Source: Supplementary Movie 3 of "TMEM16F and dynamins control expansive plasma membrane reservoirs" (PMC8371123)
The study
The authors combine patch-clamp measurements of membrane area with live fluorescence imaging in cultured cells to study how the plasma membrane changes when cytoplasmic calcium rises, and what the lipid scramblase TMEM16F and dynamins do in it.

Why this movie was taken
It is the video version of a figure panel on Trypan Blue (TB) labelling. One BHK (hamster kidney) cell expressing the Na/Ca exchanger NCX1 is imaged by confocal microscopy at 37 °C. TB in the bath is applied and washed out, before and after cytoplasmic calcium is raised by reverse Na/Ca exchange (brief extracellular calcium). TB does not cross the membrane; it fluoresces when bound to membrane sugars and proteins, so it reports membrane reachable from outside. Single panel labelled TB; grey scale appears inverted (darker = more fluorescence). The printed clock, marked "sec", appears to be min:s, 00:00 to 06:38, about 2 s per frame. Scale bar 5 µm. Exact times of solution changes are not given, and the dark blur at the left is not identified.

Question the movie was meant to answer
Where does TB label the cell, and does the labelling change with calcium elevation and with dye washout?

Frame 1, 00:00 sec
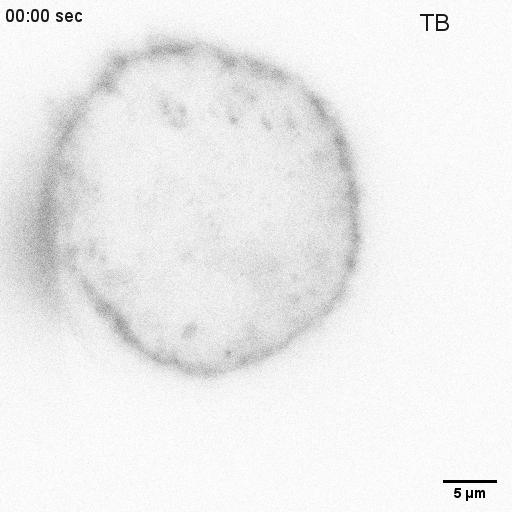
A single BHK cell, rounded and nearly 30 µm across, presents its plasma membrane to the bath. That surface is a lipid bilayer carrying proteins and a sugar coat, and it may include folds or narrow-necked invaginations as well as the visible outline. NCX1 normally uses the inward sodium gradient to expel calcium; run in reverse, it admits calcium when calcium is briefly supplied outside. Calcium can then activate TMEM16F, which lets phospholipids move between leaflets. Membrane area might grow either because internal vesicles fuse with the surface or because folded membrane, perhaps held closed with the help of dynamins, opens to the bath. TB tests what is reachable: membrane already connected to the outside should label before calcium rises and release dye on washout if binding is reversible, whereas newly exposed membrane should add signal afterwards.

The cell appears to be at rest, with an intact barrier: weak, patchy signal follows its edge, while the interior stays pale, with no sign of dye flooding the cytoplasm. A few faint spots beneath the edge could be invaginations, endosomes or autofluorescent organelles; one optical section cannot decide. The weak rim could be early or residual TB or background fluorescence, so this frame alone does not establish whether dye is present.

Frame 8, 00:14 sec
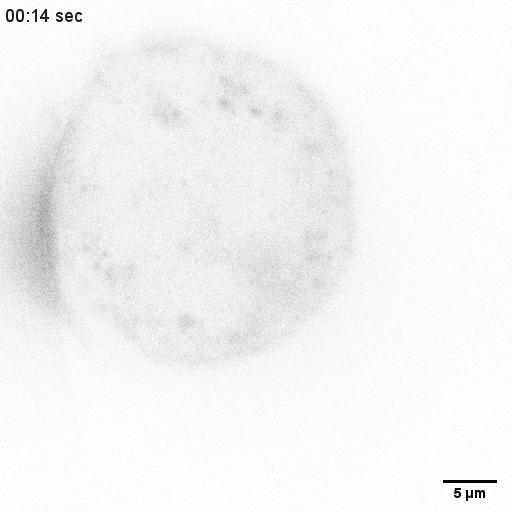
The plasma membrane releases its TB within a few seconds, so at this stage the dye is bound loosely and reversibly to sites open to the bath. Rim signal holds steady to about 10 s, weakens at 12 s and is almost gone at 14 s, when the "TB" caption also disappears, probably marking washout. This settles the earlier doubt: most of the rim signal was bound TB, not background. So steep a drop after a steady phase fits solution exchange with rapid unbinding better than bleaching, and membrane internalisation would have carried signal inward, which is not seen.

The spots beneath the edge persist, so their contents do not exchange with the bath on this timescale. They are probably autofluorescent organelles or closed endosomes that took up dye earlier, rather than open invaginations. The cell keeps its rounded form and the cytoplasm stays pale, with nothing yet suggesting a calcium response. This gives a resting baseline: surface labelling that washes off.

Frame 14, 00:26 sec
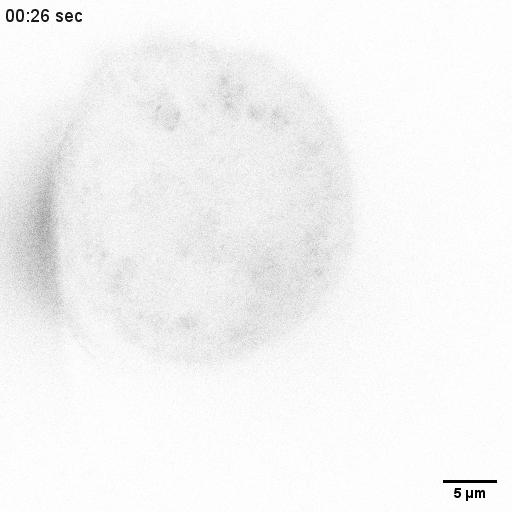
The cell holds its washed-out baseline: over these 12 s the rim stays barely above the cytoplasm and neither regains TB nor visibly loses much more. Release was therefore essentially complete within the few seconds around 12–14 s, leaving no obvious slow component, as might be expected from dye escaping narrow-necked membrane pockets. A small or deep pool could still fall below detection in this single section.

The spots beneath the edge remain in roughly the same clusters, but individual ones shift, sharpen or fade from frame to frame. This fits small organelles jostling in live cytoplasm and drifting through the focal plane, and their persistence without dye outside further supports closed or autofluorescent compartments. The cell's outline is steady, with no blebbing or swelling, so there is no visible sign of a calcium response. TB alone cannot report calcium, however, so the timing of Na/Ca exchange remains open.

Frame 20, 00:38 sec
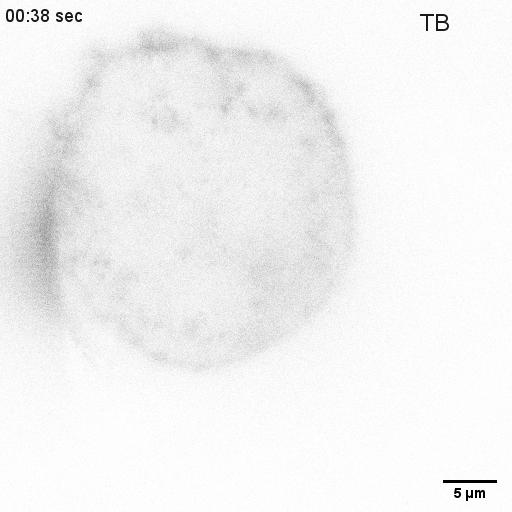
The plasma membrane binds TB again almost at once, confirming that its outward-facing sites empty and refill reversibly. Within one 2 s step, by 00:28, the rim goes from bare to labelled nearly all round, stays level to 00:36, then fades sharply at 00:38. Filling shows no obvious slow phase, as dye seeping into narrow-necked pockets might produce, although a small pool could be missed.

Release is caught midway: the lower rim has almost cleared while the upper edge keeps some dye. Bath fluorescence also drops partway through this line-by-line scan, so the upper edge was probably just read earlier; this need not mean that solution reached one side first. It does show that most sites let go of TB within about a second or two.

The labelled surface is uneven, with a shallow notch on the lower flank and grainy patches beside the blur, probably folds or obliquely cut membrane. The deeper spots barely respond to either dye change, again favouring closed or autofluorescent organelles. The rim labels about as strongly as in the first exposure, so the number of accessible sites has not changed. No swelling or blebbing appears.

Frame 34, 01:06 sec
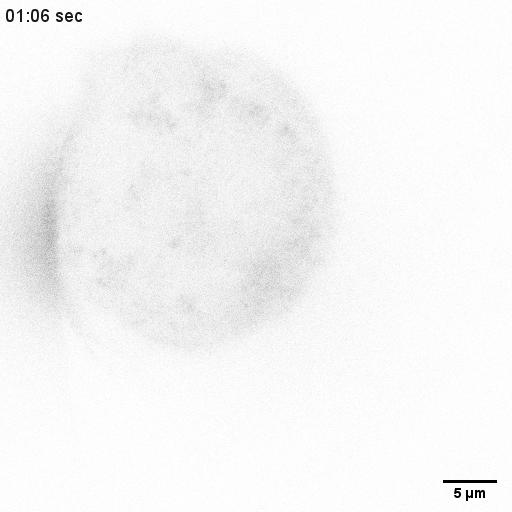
The plasma membrane completes its second release of TB: the little dye left along the upper edge at 00:38 is gone in the next scan, and the rim stays bare to 01:06. The two washouts reach the same low level, so labelling remains reversible, with no sign of a retained surface pool or of newly exposed membrane.

The new behaviour is a slow change in the cell's profile. The free flank and lower edge draw in steadily by roughly 1.5–2 µm, while the side against the unidentified blur stays put, as if held there. The organelles move unequally too: those near the free flank shift inward by about 1.5 µm, those near the attached side by only about half a micrometre. The cell therefore does not simply slide as a whole. It could be losing water, for instance if salt efflux pulled volume down, and calcium-activated channels can drive this in other cells. But the edge also softens, so the cell may be tilting or lifting so that a narrower slice is imaged. One section cannot separate these, and neither establishes a calcium rise.

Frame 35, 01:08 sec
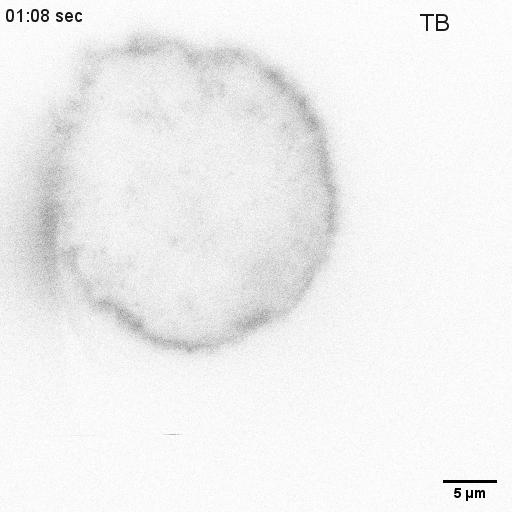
The plasma membrane takes up TB for the third time, again going from bare to labelled nearly all round within one 2 s step. The "TB" caption returns with the signal, supporting the earlier reading that it marks dye in the bath. External binding sites therefore remain available after two washouts, and the barrier still holds: the cytoplasm stays pale and the deeper spots gain no signal.

Label is heaviest in short arcs on the upper shoulder and lower flanks, probably where the surface is folded or cut obliquely. Denser binding sites could look the same.

The labelled rim follows the drawn-in outline of 01:06, so the smaller profile persists. The rim is about as strong as before but broader, roughly 1.6 µm across against 1.25 µm in the previous exposure. The softness at 01:06 was therefore not only a lack of dye: a more oblique cut through the membrane, as from tilting or lifting, would broaden the rim, and so would fine folding of a shrinking surface. Nothing here exceeds earlier labelling, so a calcium response is still not evident.

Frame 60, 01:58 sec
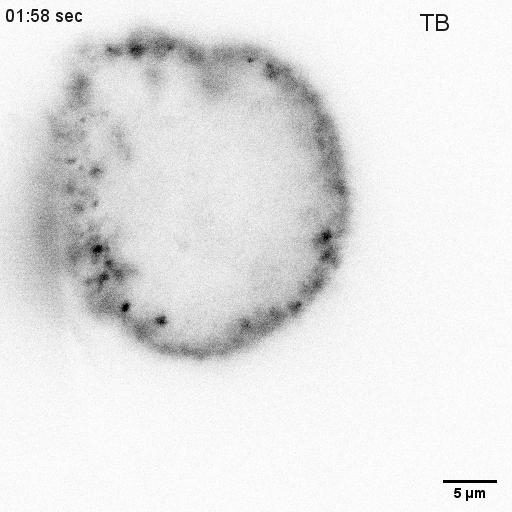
The cell now responds to calcium, and fast. After another reversible TB cycle (bare by 01:24, relabelled by 01:30) and steady labelling to 01:42, the "Ca" caption comes on at 01:46; the rim is already brightening at 01:44–01:46 and reaches almost three times its earlier dye signal by 01:50. The thin rim becomes a thicker, grainy band with puncta up to a few micrometres inside the edge. Reverse Na/Ca exchange has probably raised cytoplasmic calcium, making many more TB-binding sites reachable.

Deep puncta favour opening of invaginations that had excluded dye, perhaps through TMEM16F-driven lipid scrambling. Vesicles that fuse but stay connected, new endocytosis, or stronger TB binding to scrambled membrane could also contribute. The cell centre is still pale but brightens by about half, so some label is seen deep in the cell: out-of-focus membrane, fine uptake or slight dye entry, but not broad rupture.

The caption goes off at 01:56, yet the label remains at 01:58, with fewer, darker spots, some set deeper. Whether they are open to the bath awaits washout. The earlier draw-in began well before calcium and had only partly reversed, so it was not this response.

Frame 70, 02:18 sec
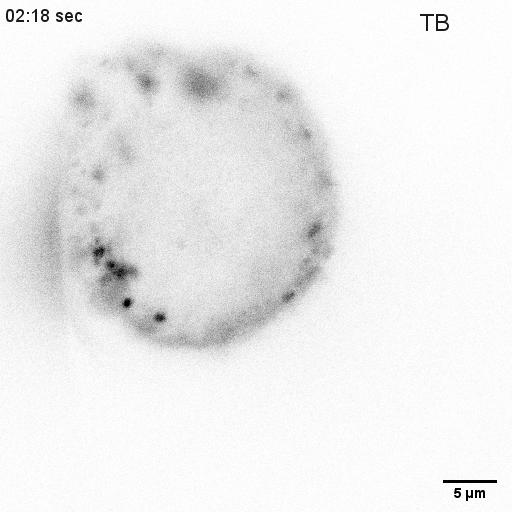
The cell now splits its calcium-induced label into pools. More than half of the peripheral dye signal is reversibly bound and open to the bath: it holds steady to 02:04, falls by almost half by 02:08 and keeps falling more slowly to 02:16. Membrane exposed after calcium therefore still releases TB, probably because opened invaginations stay continuous with the surface. Simple surface membrane with more or stronger binding sites would behave similarly. Unlike the washouts before calcium, this one leaves the rim well above its bare level.

Another pool resists washout. The strongest puncta beside the attached flank, a few along the free edge and a diffuse patch beneath the upper edge remain. They may be sealed endosomes, deep pockets with slow exchange, or tightly bound dye. The faint haze that the cell centre gained with calcium also stays when the rim pales, so it is not just stray light from the washed rim; TB taken up in fine vesicles or leaking slightly into the cytoplasm could explain it.

The "TB" caption is back by 02:18, but only the lower rim is relabelled: dye is just arriving during this scan. The free-edge puncta have moved inward by up to 1 µm during washout, as the edge did in an earlier dye-free period, suggesting a solution or flow effect.

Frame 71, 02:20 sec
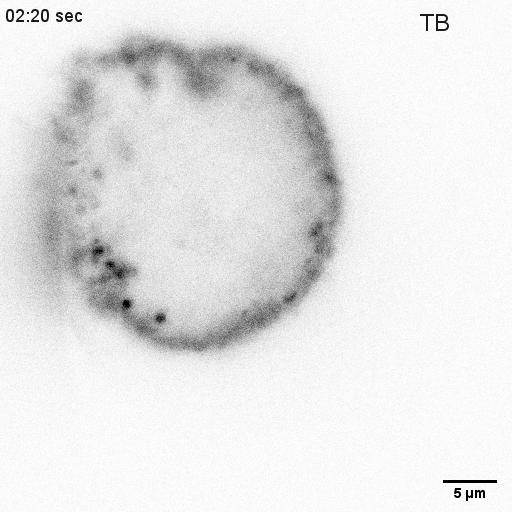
The membrane exposed during the calcium rise is still open to the bath: TB rebinds around nearly the whole periphery within this 2 s step, including the upper and free edges that were almost bare at 02:18. With only the "TB" caption showing, the accessible state has outlasted the calcium pulse. The relabelled zone is a grainy band, about 2 µm deep, rather than the thinner rim seen before calcium. This suggests that opened invaginations or added membrane remain connected to the surface, though denser binding sites on folded, obliquely cut membrane could look similar.

The strongest puncta beside the attached flank barely change, as expected for sealed endosomes or already saturated, tightly bound dye. The diffuse patch beneath the upper edge now joins the labelled rim, so it may be a deep infolding with slow dye exchange rather than a closed compartment. The centre hardly changes as the rim refills, so dye is not pouring across the membrane, although the centre keeps the slight haze it gained with calcium.

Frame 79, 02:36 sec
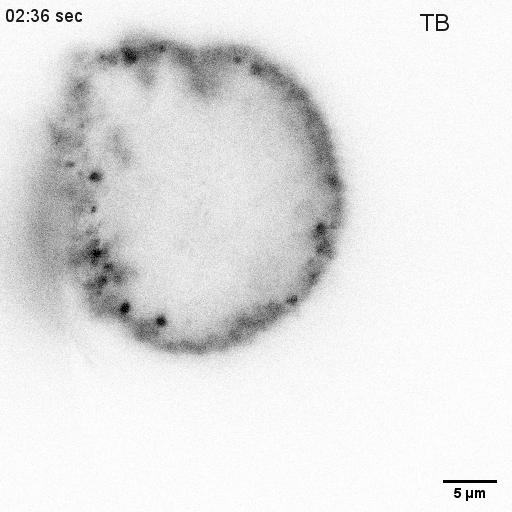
The cell holds its post-calcium state: the peripheral membrane filled with TB within a few seconds and has stayed near a plateau since. The grainy band neither thickens nor thins clearly by 02:36. The exposed membrane therefore seems stable over these 16 s, with no sign of more opening or of bulk retrieval into the cell. A slow exchange between the two could still go unnoticed in one section.

Against this steady rim, some puncta sharpen, including ones at the upper edge, the free flank and just inside the lower rim. Another beside the attached flank darkens, fades and darkens again, which points to movement through the focal plane more than to steady dye loading. Some could still be narrow pockets filling or endosomes forming, but no punctum is seen pinching off and travelling inward.

The infolding beneath the upper edge stays labelled. The cell centre creeps up by about a tenth while the rim is level, so stray light from the rim does not readily explain it. A little TB may be reaching the interior, by a small leak or by fine endocytosis; the slow rise is far from the flooding expected of a broken membrane. Only another washout can show whether this signal and the puncta are retained.

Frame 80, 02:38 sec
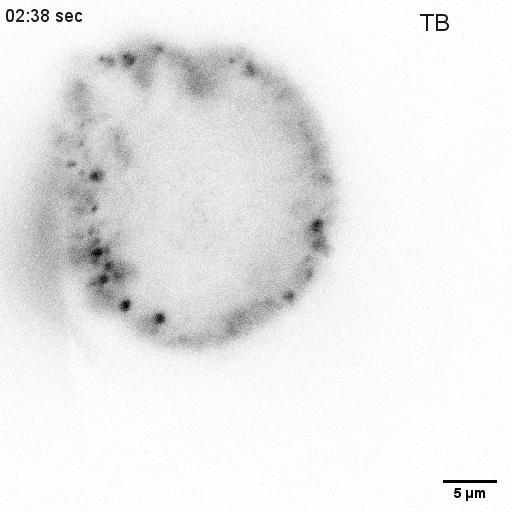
The exposed peripheral membrane is releasing TB again: the band loses nearly half of its dye signal all round the cell within this 2 s step. Bath fluorescence has already returned to its dye-free level, so washout has begun although the "TB" caption is still on. Membrane made accessible by calcium therefore stays mostly open to the bath, well after calcium was removed.

The puncta now separate by behaviour. Those beside the attached flank, just inside the lower rim and low on the free flank remain dark, favouring sealed endosomes, slowly exchanging pockets or tightly bound dye. Others, on the upper edge and higher on the free flank, fade with the rim, so at least part of their signal was open to the bath. The infolding beneath the upper edge holds its label better than the neighbouring rim, as slow dye escape from a deep fold would predict. The faint haze in the cell centre does not leave with the rim.

The free flank looks drawn in, but its puncta shift by only a few tenths of a micrometre, so most of the change is lost edge label. There is no sign of a rapid contraction of the cell.

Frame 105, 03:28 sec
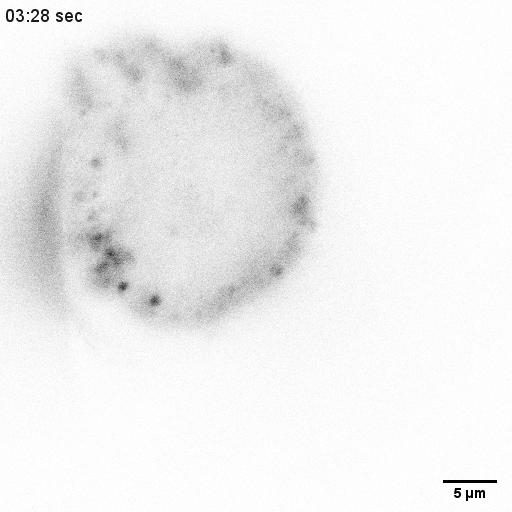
The cell clears much of its readily exchangeable TB and is left with a pool that washes out only slowly. The caption is off by 02:40, and rim dye signal is down to about half by 02:46 and a third by 03:28, confirming that membrane exposed after calcium is still open to the bath. Unlike the bare rim after the pre-calcium washouts, a faint band along the lower flank and the infolding beneath the upper edge remain, probably because dye escapes slowly from deep folds or binds more tightly.

The puncta beside the attached flank and inside the lower rim hold their places relative to one another, but most pale gradually over 50 s. Sealed endosomes could do this by bleaching, and narrow-necked pockets by leaking dye; focal drift also contributes, as the free-flank punctum blurs at 03:04 and sharpens again. The central haze declines only slightly, so it behaves as retained label rather than bath-exposed membrane.

The free and lower edges draw in about 1.5 µm, mostly by 03:04. Puncta near the free flank move with them, whereas those on the attached side move much less, as in the dye-free period before calcium. Some shrinkage is possible; tilting or a changing section could look the same.

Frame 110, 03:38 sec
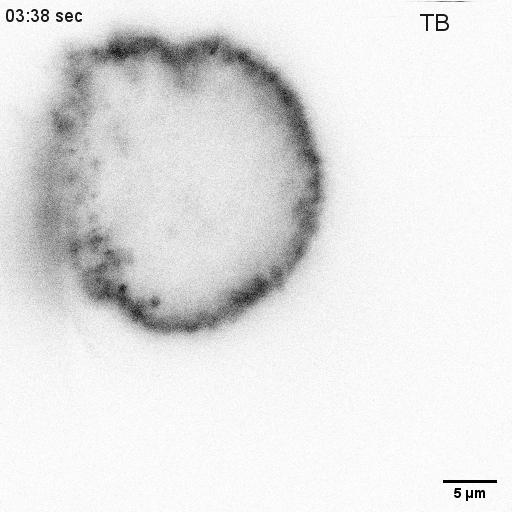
The plasma membrane rebinds TB more than a minute and a half after calcium was removed, so the membrane that became accessible during the calcium rise has not been retrieved in bulk. The washed-out state holds to 03:34. TB then fills the free, upper and lower edges by 03:36, and labelling deepens further by 03:38. The side against the blur lags by about one step, probably because dye reaches that sheltered membrane later.

The label is still a grainy band, thicker and stronger than the pre-calcium rim, as expected if opened folds remain continuous with the surface. The deep part of the infolding beneath the upper edge gains much less than its mouth, consistent with slow exchange.

The puncta inside the lower rim and in the attached-side cluster do not load with dye; one pales. This favours sealed endosomes over open pockets, though focus could contribute. The free edge moves out by about 0.5 µm, partly because its outermost membrane is labelled again.

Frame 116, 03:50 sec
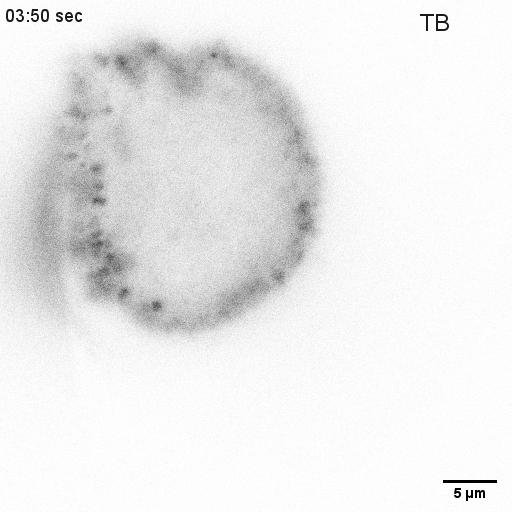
The peripheral membrane holds a steady load of TB to 03:48 and then releases about half of it within one 2 s step, so the area exposed by calcium still exchanges freely with the bath two minutes after the pulse. Bath dye has already gone, although the caption is still on. The ten-second plateau gives no sign of bulk retrieval or further opening.

The infolding beneath the upper edge behaves differently: its deep part darkens modestly while the rim is level, then keeps its label as the rim fades. Slow filling and slow release together strengthen the case for a deep, restricted space still connected to the bath.

A row of puncta just inside the attached flank becomes distinct by about 03:44 and survives the rim's drop. These may be pockets filling slowly or new endosomes taking up TB, but drift into focus could do the same. The punctum inside the lower rim gains nothing during this exposure, in keeping with a closed or tightly labelled compartment.

The cell centre rises steadily under dye, by roughly a sixth, and most of the gain stays as the rim fades. TB therefore seems to reach the interior slowly, by a small leak or fine endocytosis, although the centre remains much paler than the membrane.

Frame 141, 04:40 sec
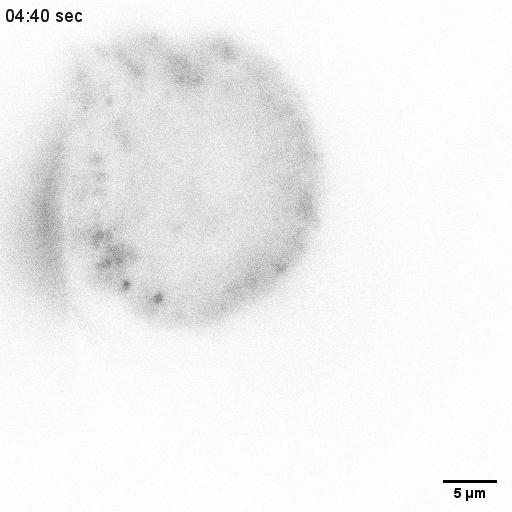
The cell again empties its readily exchangeable TB within seconds and then loses the remainder slowly. By 03:58 the rim and the outermost puncta of the attached flank have paled sharply, so much of the calcium-exposed membrane was still open to the bath. A diffuse band along the lower flank and the infolding beneath the upper edge keep some label to 04:40, as in the previous washout, fitting slow escape from restricted folds or tighter binding.

The row of puncta inside the attached flank outlasts the rim, then fades steadily to near background, while the punctum inside the lower rim and its nearest neighbour pale less. Equal bleaching of sealed endosomes would not readily explain that difference; the row may be narrow-necked pockets leaking dye, although focal drift could contribute.

The upper and lower edges and the puncta shift together by about 0.7 µm, and the free edge does not draw in. This is mostly movement of the whole cell, so the earlier draw-in is not a necessary consequence of washout.

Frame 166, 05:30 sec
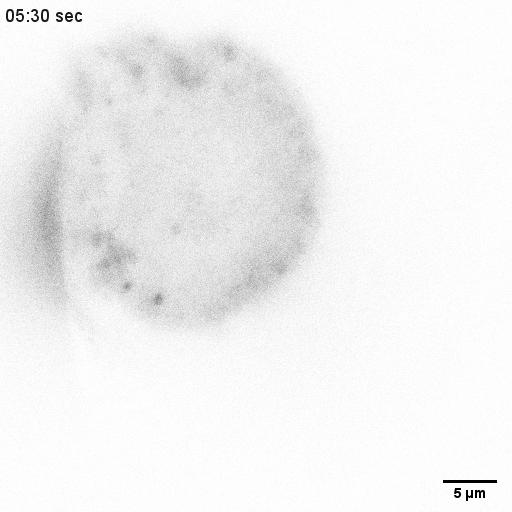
The cell has almost finished giving up removable TB, and the residue now declines slowly. No dye returns to the rim. The diffuse band along the lower flank and the infolding beneath the upper edge lose only about a quarter of their remaining dye signal between 04:40 and 05:30, much more slowly than in the first minute of washout. A decelerating loss suits a mixture: restricted folds that empty first, leaving dye that is tightly bound or sealed in and fades mainly by bleaching. Very slow escape remains possible.

The row of puncta inside the attached flank keeps fading until only traces remain, and the neighbouring cluster pales and blurs slightly. The punctum inside the lower rim stays distinct, still favouring a closed or tightly labelled compartment. A faint spot deep in the cytoplasm persists unchanged, probably an organelle.

The central haze also falls only slightly and stays well above its level before calcium, so label inside the cell is not washed off like surface label. The outline and the organelles hold still, with no draw-in or blebbing.

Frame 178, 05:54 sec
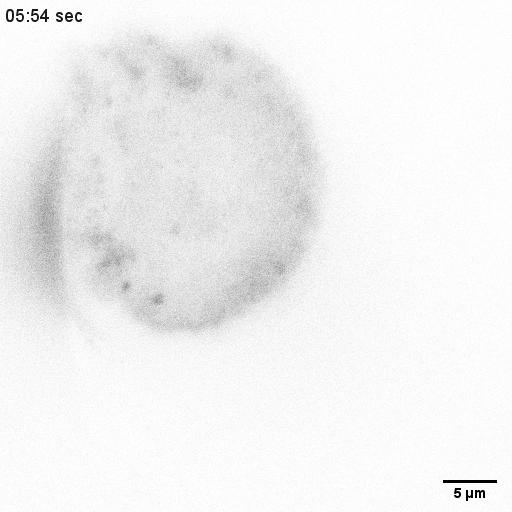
The cell's washed-out state holds until about 05:52, and the plasma membrane then begins to bind TB again. At 05:54 a thin rim has appeared along the lower edge while the upper and free edges remain nearly bare. The caption is still off, but bath fluorescence also rises partway down this scan, so dye arrived while the image was being read from the upper edge to the lower. The lower rim is simply the part recorded after dye came in; it is not a special site, and the same scan order explains the lower rim labelling first at 02:18. The immediate binding does show how fast exposed sites fill, within about a second.

Before this, the residue was nearly stable. The lower-flank band, the infolding beneath the upper edge and the attached-side cluster barely change over a further 20 s, as expected for tightly bound or sealed-in dye. The punctum inside the lower rim persists too.

Surface sites are evidently still accessible about four minutes after calcium, but this partial rim cannot yet show whether the thick, calcium-induced band will refill.

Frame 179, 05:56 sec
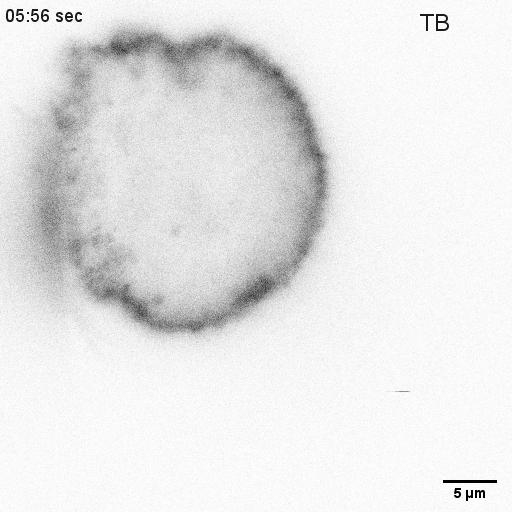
The plasma membrane refills with TB around nearly its whole periphery within one 2 s step, so sites made reachable during the calcium pulse are still open to the bath about four minutes later. The caption is back, confirming that the partial lower rim at 05:54 was dye arriving. This answers the question left there: the free edge carries an uneven band about 1.5–2 µm deep in places, with about twice the signal of the pre-calcium rim. Opened folds that stay continuous with the surface would explain this, though more or stronger binding sites still could too.

The infolding beneath the upper edge labels strongly at its mouth but not in its deep part, again fitting restricted access or label sealed inside. The lower-flank site that kept residue now gains dye heavily, so retained and exchangeable label lie close together there.

The punctum inside the lower rim and part of the attached-side cluster pale rather than load, probably from a focal shift. The centre brightens only slightly in this step, which stray light from the rim could explain, but it starts from a haze well above its pre-calcium level, so I can no longer call it dye-free.

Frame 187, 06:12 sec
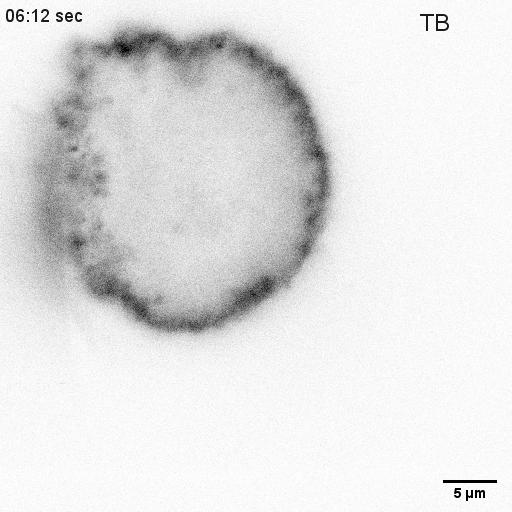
The cell is filling slower TB-accessible sites, and its interior is gaining dye as well. The peripheral band deepens quickly to about 06:02 and only slowly afterwards, becoming more beaded along the free edge. Inside the attached flank, puncta that were barely visible at 05:56 emerge from 05:58 to 06:02, and those farthest inward strengthen until about 06:10.

A similar row appeared here during the previous dye exposure and faded after washout. Its return with TB favours narrow-necked pockets still connected to the bath, filling and emptying more slowly than the open rim. New uptake could contribute, and dye also reaches this sheltered side late. Focal drift remains possible, but it would have to coincide with dye twice. The punctum inside the lower rim still does not load, in keeping with a closed compartment.

The cell centre rises steadily by about a quarter while the rim gains rather less after its first seconds. Before calcium, dye in the bath hardly changed the centre, so this probably reports slow TB entry or fine endocytosis, with some out-of-focus light. Trypan Blue can enter living cells through small pores (PMC3167804), so slight entry need not mean rupture or death.

